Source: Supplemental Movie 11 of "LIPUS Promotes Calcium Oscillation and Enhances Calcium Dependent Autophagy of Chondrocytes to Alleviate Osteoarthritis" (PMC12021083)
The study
The authors apply LIPUS, a pulsed acoustic wave used in physical therapy, to cultured mouse chondrocytes and to live animals, and examine calcium signalling, autophagy and cartilage matrix in the context of osteoarthritis.

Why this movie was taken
It belongs to a set of three (Movies 9 to 11) comparing LIPUS alone, adenophostin A (AdA) alone, and both together. AdA is an agonist of the IP3 receptor, a channel that releases calcium from the endoplasmic reticulum. From the order in the text this should be the LIPUS plus low-dose AdA group; the labels confirm LIPUS, but no label names AdA. Cells are primary chondrocytes from newborn mouse knees, made inflammatory with IL-1β and loaded with Fluo-4 AM (green, brighter when cytosolic calcium rises). Single wide-field fluorescence panel. Images were acquired every 0.5 s; the printed clock runs from 00:01 to 09:57 (min:sec), with labels such as "Before LIPUS" and "After LIPUS". LIPUS: 1.5 MHz, 1.0 kHz pulse repetition, 30 mW/cm², 20% duty cycle. No scale bar in the frames shown.

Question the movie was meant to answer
How does calcium in individual chondrocytes behave over time when LIPUS is applied together with AdA, and how does this compare with either treatment alone?

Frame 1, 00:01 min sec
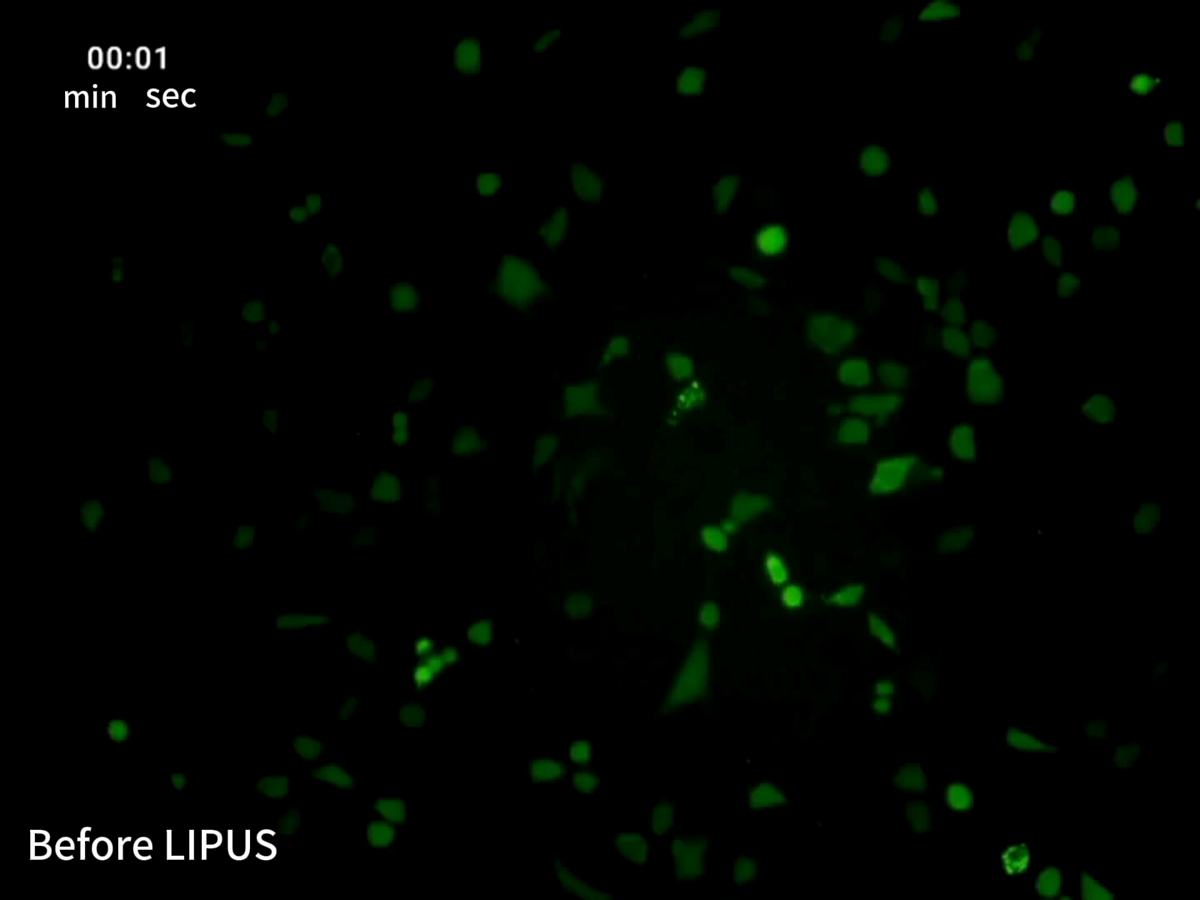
These are primary chondrocytes from newborn mouse knees, the cells that build and maintain cartilage matrix, here pushed toward an osteoarthritis-like state with IL-1β. A resting chondrocyte keeps cytosolic calcium near 100 nM by pumping it into the endoplasmic reticulum and out across the plasma membrane. When IP3 receptors open, the reticulum releases calcium, which promotes further opening, so a cell can fire a spike or oscillate until pumps clear it. Ultrasound could feed into this through mechanosensitive channels or receptor-driven IP3 production; AdA, if present as the movie order suggests, would open the same receptors directly. The experiment asks whether the two inputs add up.

Before LIPUS, most cells hold a dim, even Fluo-4 signal, consistent with low resting calcium. They lie mostly apart, polygonal to spindle-shaped, with a few small clusters where neighbours might communicate. A handful of compact, rounded cells are much brighter; they may have raised calcium, but Fluo-4 is not ratiometric, so thickness or heavier dye loading could explain this equally well. Two cells with speckled signal probably hold dye in organelles or are damaged. One frame cannot show whether any cell is already spiking, so each cell's own baseline must be its reference.

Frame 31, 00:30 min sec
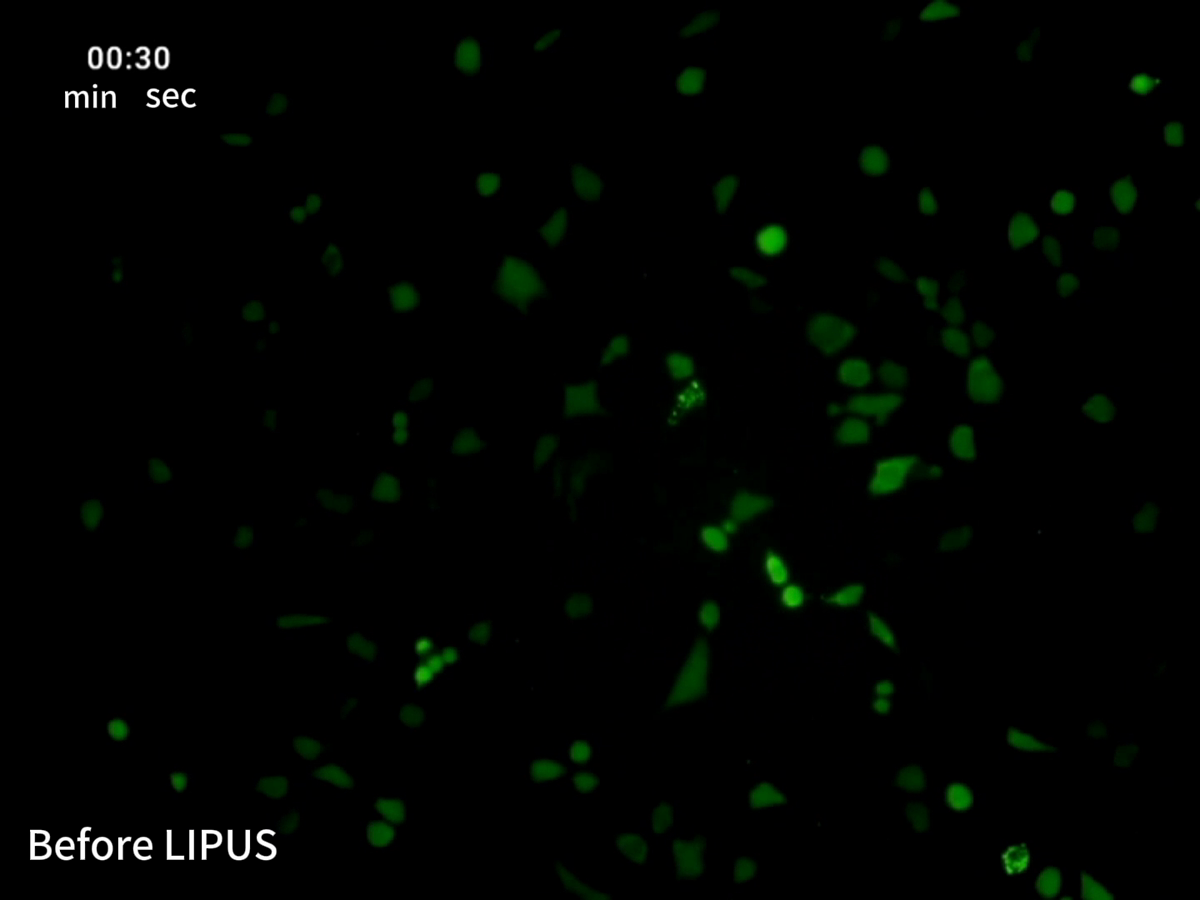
Most chondrocytes stay at rest, holding calcium low and steady before ultrasound, but at least one fires by itself. A small, isolated cell near the lower left edge is dim until about 00:09, bright by 00:14, then fading by 00:30 though still above its start. A rise within about five seconds and a slower fall fit a calcium transient: channels open quickly, probably IP3 receptors amplified by calcium-induced release, and pumps then clear the cytosol. A brief influx through membrane channels could look the same. A cell beside the small left-hand cluster dims over the first ten seconds or so, perhaps the tail of a transient begun before recording.

These events stay within single cells, with no visible spread to neighbours. The bright rounded cells and the speckled ones hold steady, so their brightness is not a brief spike. Spontaneous firing is therefore part of the baseline, and a few later transients alone would not prove a response to ultrasound.

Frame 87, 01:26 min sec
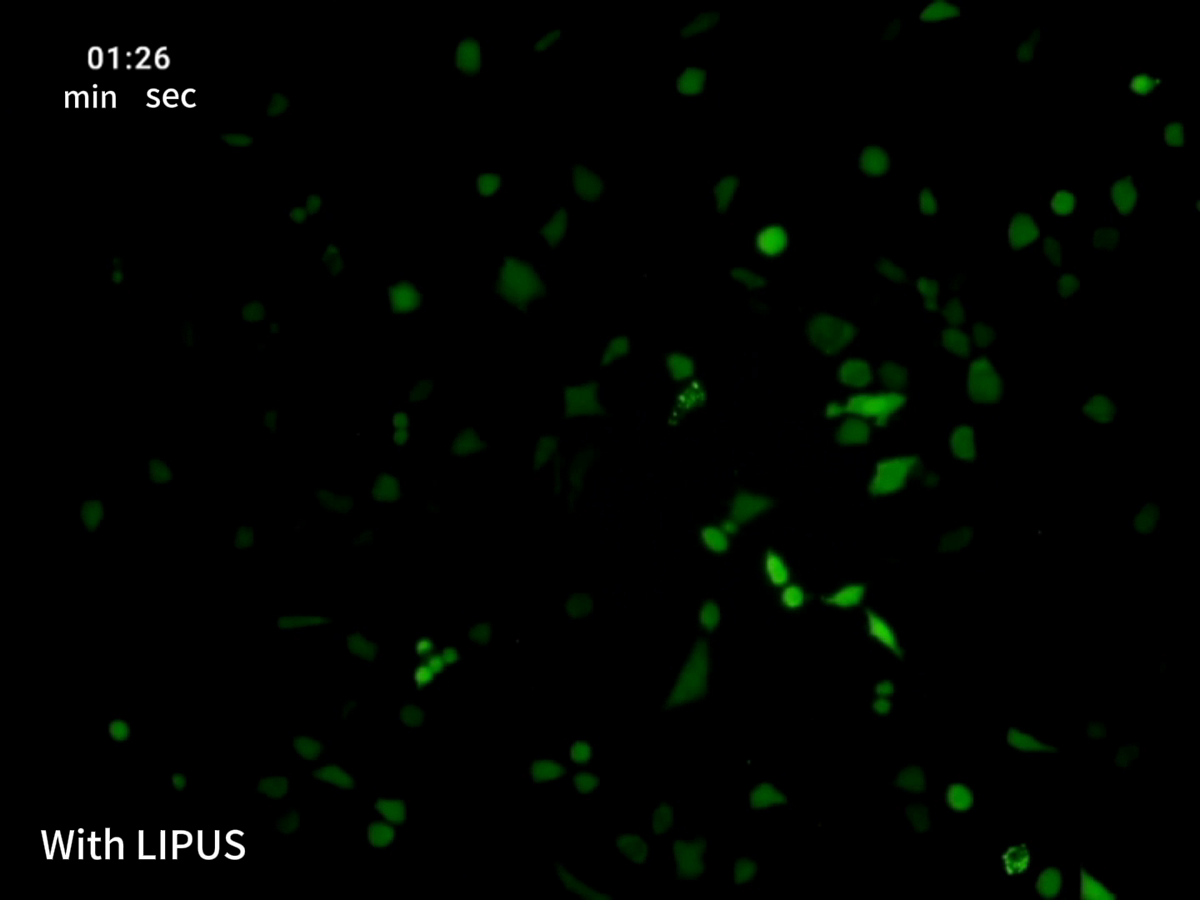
Ultrasound comes on at 00:59, and within about 25 seconds five chondrocytes raise their calcium, each on its own schedule, while most stay at rest. The spindle-shaped cell above the centre starts within about two seconds, peaks near 01:06 and is close to baseline again by 01:20, a brief transient. The elongated cell in the right-hand cluster climbs from about 01:05 and is roughly twice as bright by 01:26. A spindle cell below it, the cell touching that one and a large cell in the bottom right corner rise over the same period.

The scattered timing argues against a heating or optical artefact, which should shift all cells together. It fits cells near a release threshold, with ultrasound probably adding calcium entry or IP3, and AdA, if present, sensitising the receptors. Chance firing still contributes: before the sound, the four-pointed cell near the centre gave a small spike at 00:35, and a cell to the left of the broad polygonal cell had begun climbing from about 00:33.

The elongated cell's close neighbours stay dim, so there is no evident wave. The early spontaneous firer has declined further as pumps clear its calcium.

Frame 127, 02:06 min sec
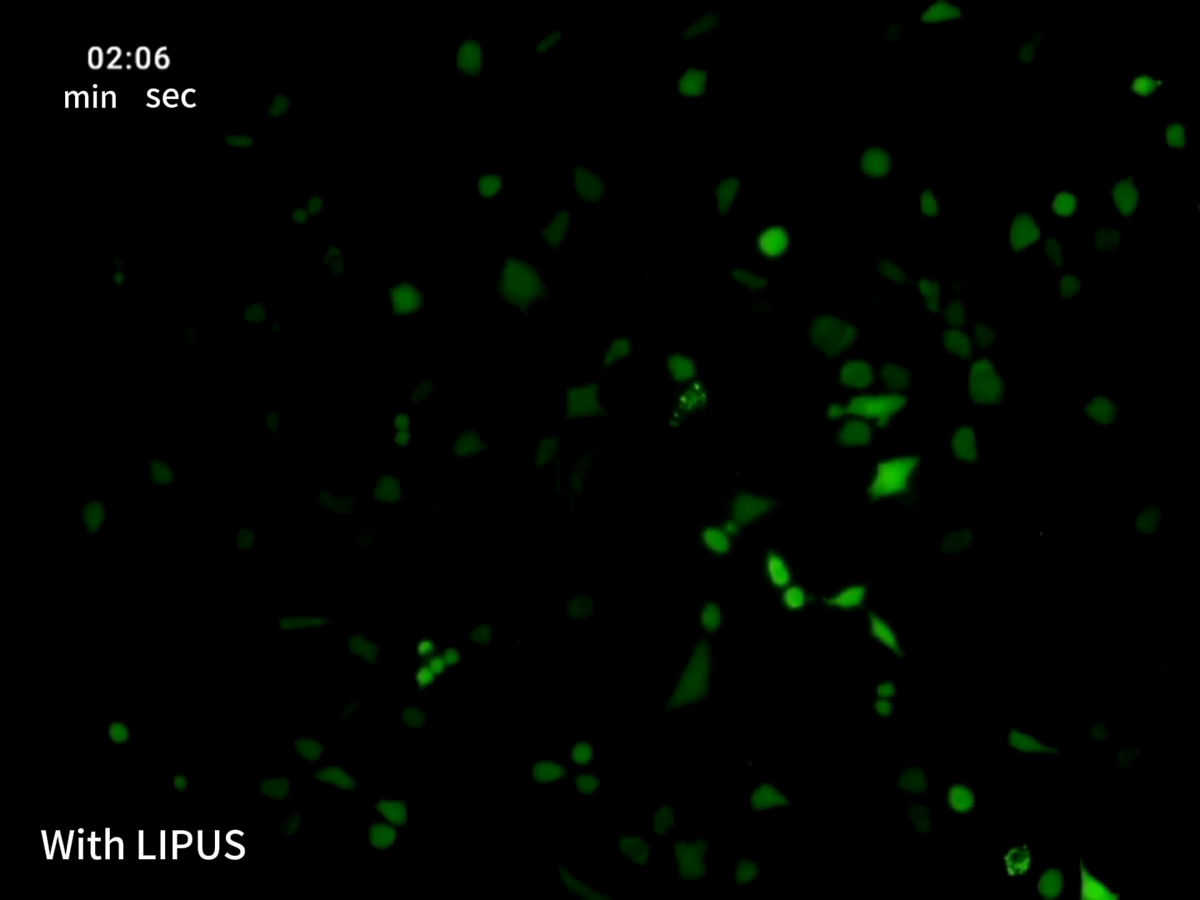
Chondrocytes under ultrasound now show both brief and slow calcium patterns, still in only a few cells. The spindle cell above the centre, the one that fired near 01:06, peaks again at 01:47 and is fading by 01:53. Two transients about 40 s apart suggest repetitive firing: IP3 receptors open, pumps clear the cytosol, and the channels and store recover before the next release.

By contrast, the broad diamond-shaped cell below the right-hand cluster brightens gradually, its centre about 1.7 times its starting level by 02:06. Such a climb suggests calcium entry or release outpacing removal. A thin, knob-tipped process beside this cell starts to draw in at about 01:16, when its calcium has risen less than a tenth, and has folded under its lower edge by about 01:55. The movement therefore begins before most of the rise, so detachment could have tugged on mechanosensitive channels; the process might instead belong to a thin neighbour.

The large corner cell peaks near 01:55 at about three times its resting signal. The elongated cell and the spindle cell lit at 01:26 decline slowly as pumps regain control, while most other cells stay steady and no wave appears.

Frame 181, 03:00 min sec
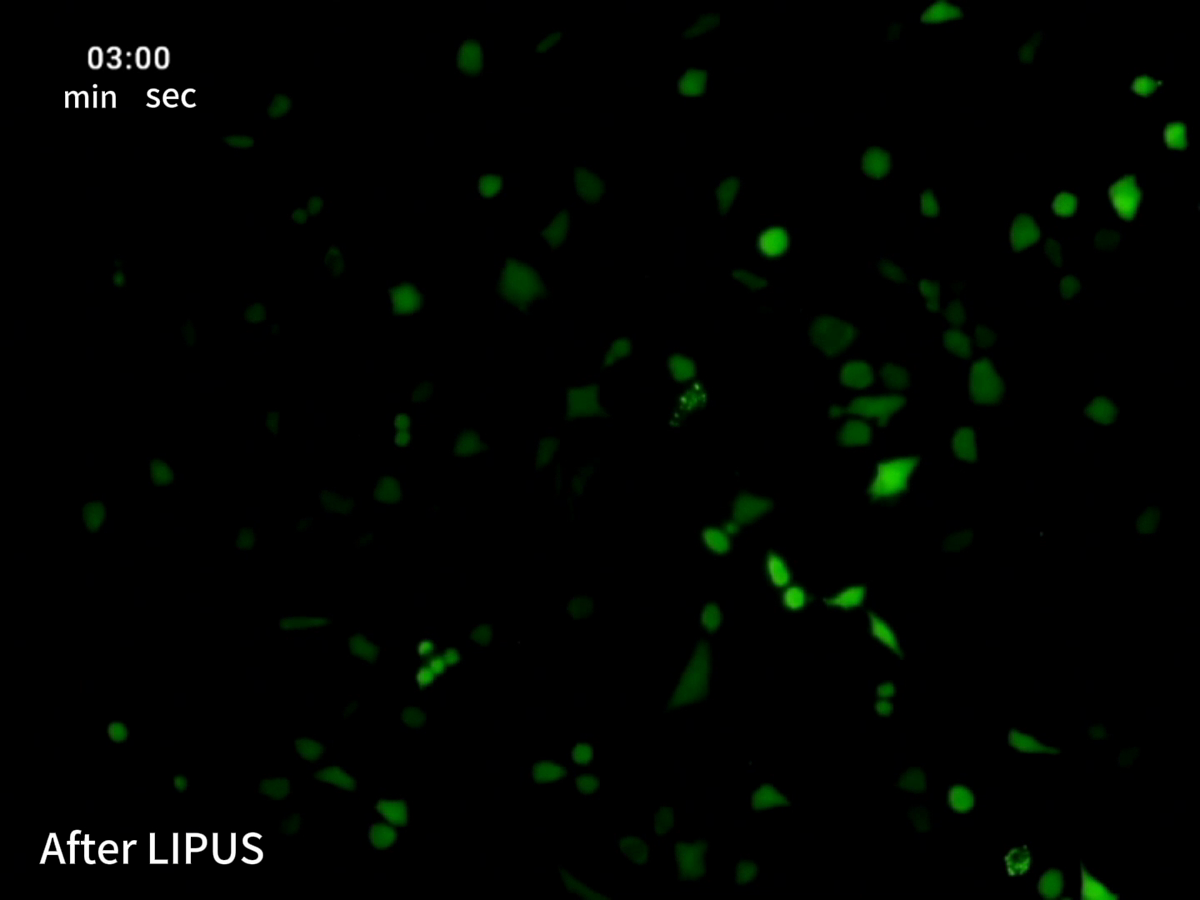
Ultrasound ends at 02:59, but calcium activity does not stop with it. The spindle cell above the centre fires a third time, peaking at 02:32 and fading by 02:42; intervals of 41 and 45 s strengthen the case for a cycle of release, pump clearance and recovery of IP3 receptors and stores. A small cell between the polygonal and four-pointed cells fires about two seconds before it. They are not in contact, so a diffusing messenger such as ATP is possible, but so is coincidence.

Near the right edge, one chondrocyte raises its calcium between about 02:35 and 02:47 and is still high at 03:00. A small cell beside the left-hand cluster spikes at 02:51. A polygonal cell near the right edge brightens sharply from 02:56, so its rise began before switch-off and was not triggered by it.

The elongated cluster cell returns to baseline, whereas the diamond-shaped cell peaks near 02:15 and then holds, suggesting continued entry or release balancing removal. Quiet cells dim by a few percent around switch-off, but the raised cells do not drop together, so their elevations probably do not need moment-to-moment acoustic drive; lingering IP3 or AdA could sustain them.

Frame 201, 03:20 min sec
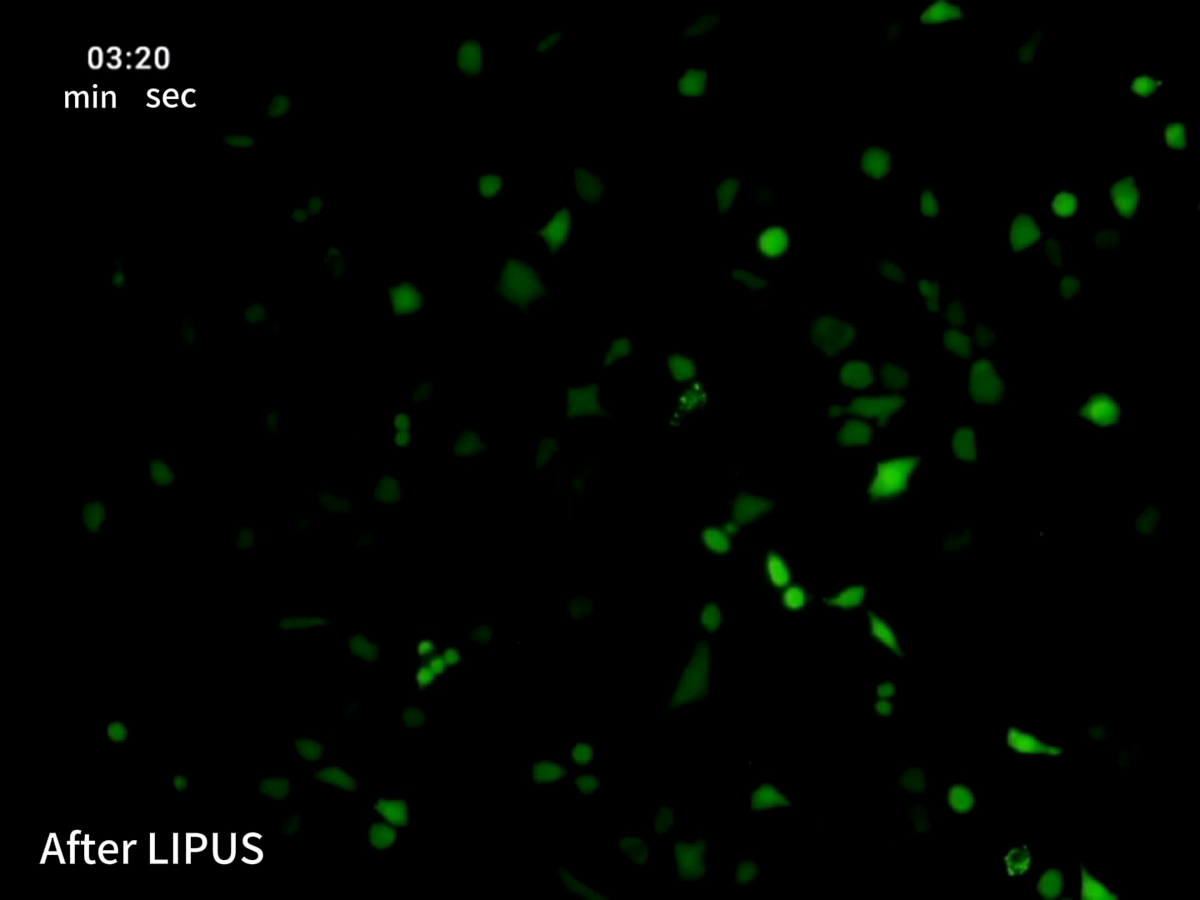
Chondrocytes keep starting new calcium rises after the ultrasound has stopped, each still on its own schedule. The spindle cell above the centre is dim through about 03:13, then brightens by 03:17 and further by 03:20. If it is the same cell as before, this is its fourth transient, roughly 44 s after the last. Its rhythm has then outlasted the ultrasound, which favours an internal cycle of IP3-receptor release and store refilling over pacing by the sound.

An isolated cell to the right of the cluster climbs from about 03:10 to 03:20, and an elongated cell in the lower right brightens over much the same period. They lie far apart with quiet cells between them, so independent firing is likelier than a spreading signal.

The polygonal cell that rose near switch-off is already fading, as expected when pumps and exchangers outpace release. The diamond-shaped cell holds its plateau. Persistent IP3, or AdA if present, could sustain this activity, but spontaneous firing may contribute.

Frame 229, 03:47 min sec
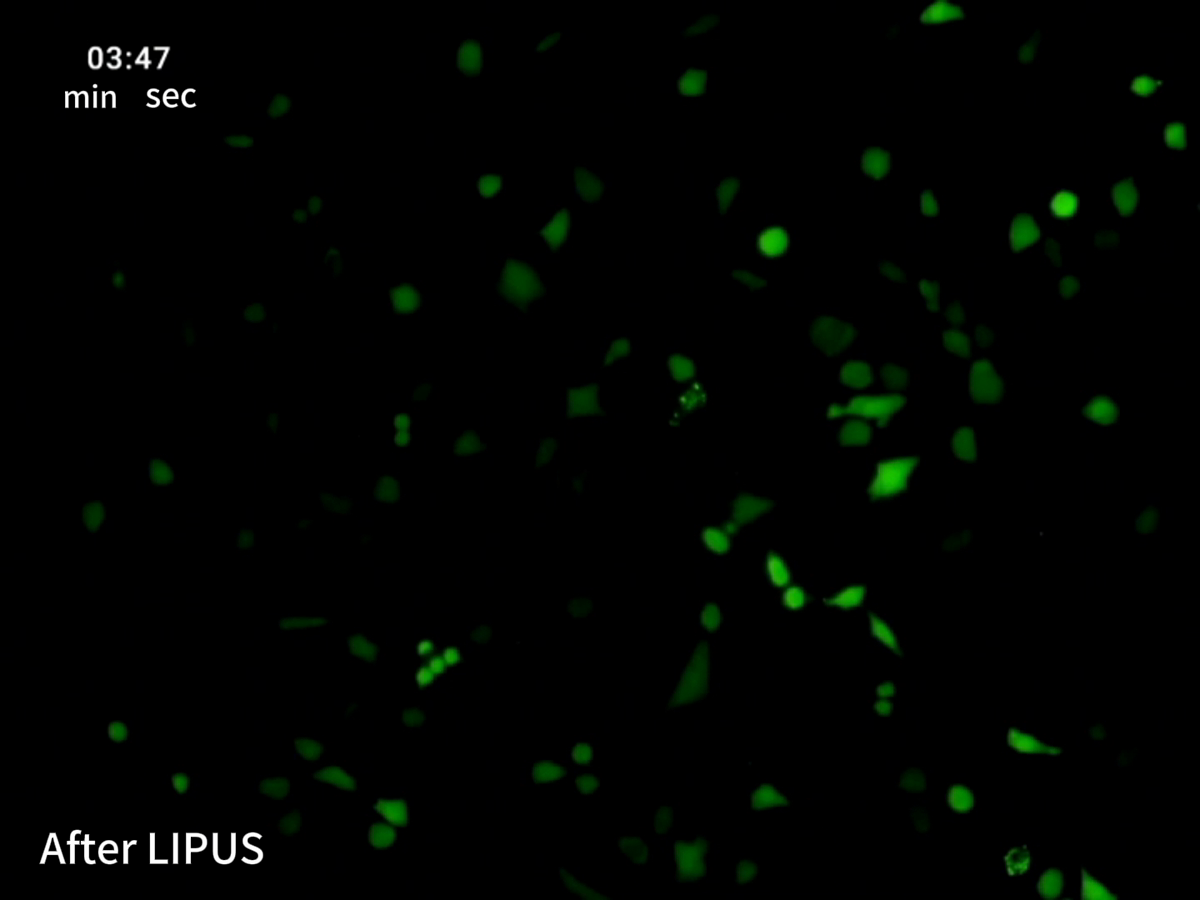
Chondrocytes keep trading places between release and recovery about a minute after ultrasound, and one shows release travelling through its own cytoplasm. The elongated cell in the right-hand cluster, quiet since about 03:00, fires again: its narrow left-hand end brightens at 03:42 to 03:43, and its body follows over the next four seconds. This order fits release starting in the process and spreading inward by calcium-induced release through IP3 receptors. Its first rise came over two minutes earlier, so its cycle is far slower than the spindle cell's. Its close neighbours stay flat.

The spindle cell switches from single transients to a burst: after 03:20 it fires again to a higher peak near 03:28, falls close to baseline by 03:38, and rises once more by 03:47. Stores or receptors therefore need not recover fully between releases.

A rounded cell in the upper right climbs steeply to a peak near 03:46, the cell near the right edge begins a second rise at about 03:34, and the small lower-left firer gives another transient near 03:40. The isolated cell right of the cluster fades as pumps clear calcium, while the diamond-shaped cell holds its plateau. Residual IP3 or AdA could support this activity, but spontaneous firing cannot be excluded.

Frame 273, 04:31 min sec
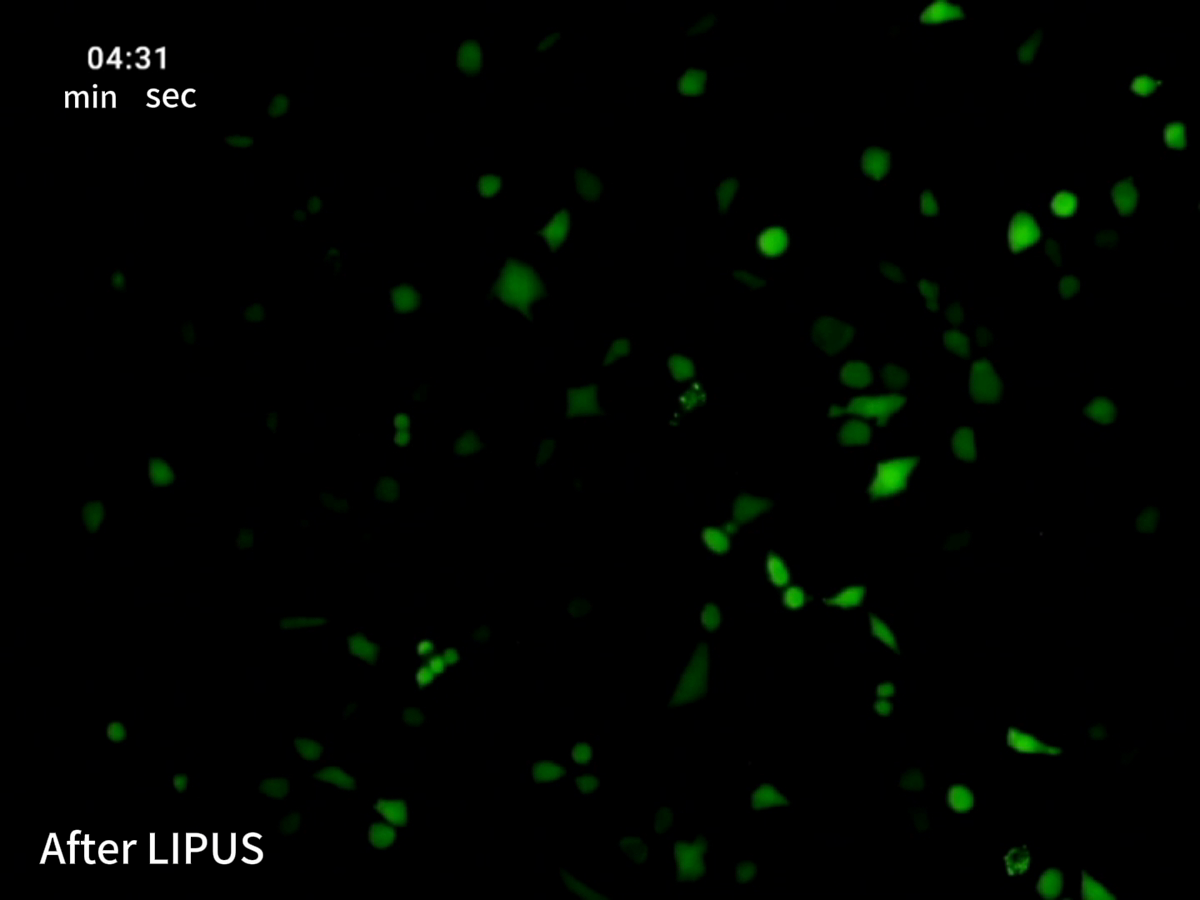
Chondrocytes continue to release and clear calcium about 90 seconds after ultrasound, and two neighbours above the centre now rise almost together. The spindle cell ends its burst just after 03:47, stays dim from about 04:02 to 04:26, then fires from 04:27 and is bright at 04:31. The broad polygonal cell beside it begins about two seconds later, and its tapering tips show up, probably because calcium-bound dye fills them rather than because they grew. A shared signal such as ATP or a gap-junction link could explain this, but one coincidence cannot exclude chance.

Beside the bright rounded cell in the upper right, another chondrocyte climbs steadily from about 03:47 to a peak near 04:26. A far-left cell and one at the top edge, both rising since the ultrasound period, are now two to three times brighter than at the start; like the diamond-shaped cell's plateau, such long elevations suggest entry or continued release keeping pace with removal.

The rounded upper-right cell, the small lower-left cell and the elongated cluster cell decline as pumps clear calcium. The lower-right elongated cell that rose near 03:20 gives a second, broader transient.

